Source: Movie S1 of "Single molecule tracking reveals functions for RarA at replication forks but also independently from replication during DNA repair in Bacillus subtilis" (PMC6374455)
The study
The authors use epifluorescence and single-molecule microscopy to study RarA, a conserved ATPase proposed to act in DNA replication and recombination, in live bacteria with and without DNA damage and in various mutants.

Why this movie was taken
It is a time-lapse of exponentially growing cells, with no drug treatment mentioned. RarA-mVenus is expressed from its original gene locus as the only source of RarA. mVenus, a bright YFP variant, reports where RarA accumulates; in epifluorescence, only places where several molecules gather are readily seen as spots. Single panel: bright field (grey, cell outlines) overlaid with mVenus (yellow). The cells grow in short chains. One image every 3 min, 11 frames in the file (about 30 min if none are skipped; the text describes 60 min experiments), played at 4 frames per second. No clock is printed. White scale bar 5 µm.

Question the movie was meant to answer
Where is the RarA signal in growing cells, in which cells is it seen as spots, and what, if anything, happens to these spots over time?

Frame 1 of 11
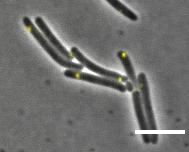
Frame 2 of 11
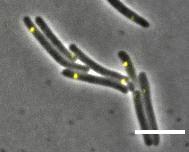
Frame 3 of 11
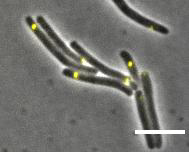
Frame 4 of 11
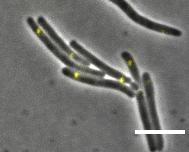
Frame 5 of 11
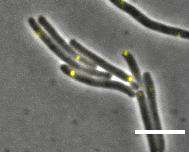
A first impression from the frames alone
The most mobile RarA assembly sits in the rod that shows the least elongation. In the frames, the short rod's RarA lies near the pole, about 1 µm in, back at the pole, then about 1.8 µm in and finally near the junction end. This rod's visible length changes little, while the long rods lengthen by roughly half and keep their strong spots at slower-changing positions. Reports of roaming RarA foci do not tie roaming to the growth state of the cell. My inference is that RarA roams when a cell has no busy fork to hold it, or when replication is blocked or finished, and is held where forks are active. A hidden inner end, or an undamaged cell just after division, could also explain the contrast.

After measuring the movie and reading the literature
Roaming RarA spot; link to growth not shown
In one short bacterium a RarA spot makes the largest jumps of five bright spots followed, but that cell's inner end is hidden, so the movie cannot show that roaming goes with slow growth.

The claimed link cannot be tested here. It needs cells with both ends visible, a replisome marker and many foci; there is one candidate cell, its inner end is hidden, and the paper has no second movie.

RarA is a conserved ATPase that gathers at replication forks and repair sites. The first reader saw the liveliest RarA spot in a short rod that seems not to lengthen, and proposed that RarA roams where no busy fork holds it.

The motion is real. From the outer pole the spot goes 0.42, 1.31, 1.48, 1.15, 0.27, 1.86, 2.32 and 2.95 µm in frames 1-8, then stays at 2.6-3.0 µm. Drift is smooth and too small to explain it. It is the most mobile of five bright spots: mean step 0.62 µm per 3 min against 0.32-0.46, with 3 of 10 steps above 0.8 µm. One other spot has 2 of 10, possibly mislinked; three have none.

Is it truly livelier? Tests disagree. A permutation of mean steps favours it (p=0.022, or 0.0055 without the doubtful links; about 0.11 and 0.03 after allowing for picking the top of five). Rank tests do not (p=0.56). The excess is confined to frames 1-7.

The growth half is not established. The rod's inner end shows no pole and fades into a grey, out-of-focus strip; its visible length wavers between 28 and 36 px. Of four long rods on the left, two lengthen about 1.5-fold, one gains 1.09-fold in visible length and one cannot be read. The spot at the junction end of the 1.09-fold rod is the slowest of five, which speaks against the pattern, but that end is also crowded. A dim spot in the long lower-right rod shifts 2.3-2.5 µm twice, though loss and reappearance would look alike.

The source paper already reports foci moving to far places in growing cells, and 16% of 108 cells with one mobile focus. The nearest other paper, PMC6458690, measured 78% mobile and 22% slow foci without damage, with stochastic halts. Roaming and resting spots side by side are therefore expected.

On mechanism, published results are mixed. Blocking (re)initiation through dnaB confines RarA; losing DnaC frees it. Polymerase inhibition is reported to confine it. H2O2 makes single molecules more dynamic, yet slows visible foci. No simple rule follows, and a fork-free cell was not identified here.

Seen: one roaming focus in one incompletely visible cell. Untested: its cause and any tie to growth. All six figures and Fig. S3 were viewed; none plots focus mobility against growth.

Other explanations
1. RarA roams because this cell has no busy fork. About 7%. For: S is livelier than its neighbours; about 44% of RarA-YFP foci merge with DnaX without drug (read off Fig. 5B); dnaC30 inactivation makes RarA molecules more dynamic and fewer at forks. Against: no fork marker and no measurable growth here; blocking (re)initiation with dnaB37 makes RarA more static (65%) and more often at the fork.
2. RarA roams because replication is blocked or DNA damaged. About 3%. Evidence is mixed. For: H2O2 raises the dynamic molecule fraction (52 to 65%, Fig. 3); MMC raises random tracks; dnaC30. Against: MMS or H2O2 slows visible foci from 78% mobile to 34-36%; HPUra is reported to confine RarA at collapsed forks.
3. Jumps are loss of one focus and gain of another. About 8%. For: S dims in frame 4 before the polar spot of frame 5; 2% of cells do this. Against: one bright spot at a time in frames 1-7.
4. Drift, splice or compression. About 2%. Drift is smooth, and block edges distort shapes by pixels, not by the 9-16 px of the big moves.

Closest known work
Nearest: PMC6458690 (opened): same fusion and 3 min interval; foci scan the whole cell with halts; mobile and slow fractions with and without damage. Left as new: only a possible tie of focus mobility to one cell's growth, which this movie cannot test.
PMC6374455 (source, opened): same movie, mobile foci; replication-state dependence for single molecules, not foci against growth.
PMC7031210 (opened in part): cites HPUra confining RarA at collapsed forks (Romero 2019b, not opened).
PMC10804225 (opened in part): review; passages read do not link RarA mobility to growth.
PMC9810338 (opened in part): E. coli protein diffusion and growth; other proteins.
PMC3000357 (not opened; abstract): RarA in the SSB interactome at forks.

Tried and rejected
Drift from the second region was discarded because it contains moving cells. Automatic pole distance for B picked up a neighbouring cell and was discarded. Automatic short-rod length is limited by the fading end and by ringing. A rank test alone would have said no difference among foci; a permutation test of means, run afterwards, favours S, so the first conclusion of no difference was dropped. Steps within a track are not independent and tracks were linked by hand; C in frames 2-4 may be a linking error. Regression of mobility on growth was not run: too few cells have both ends resolved.

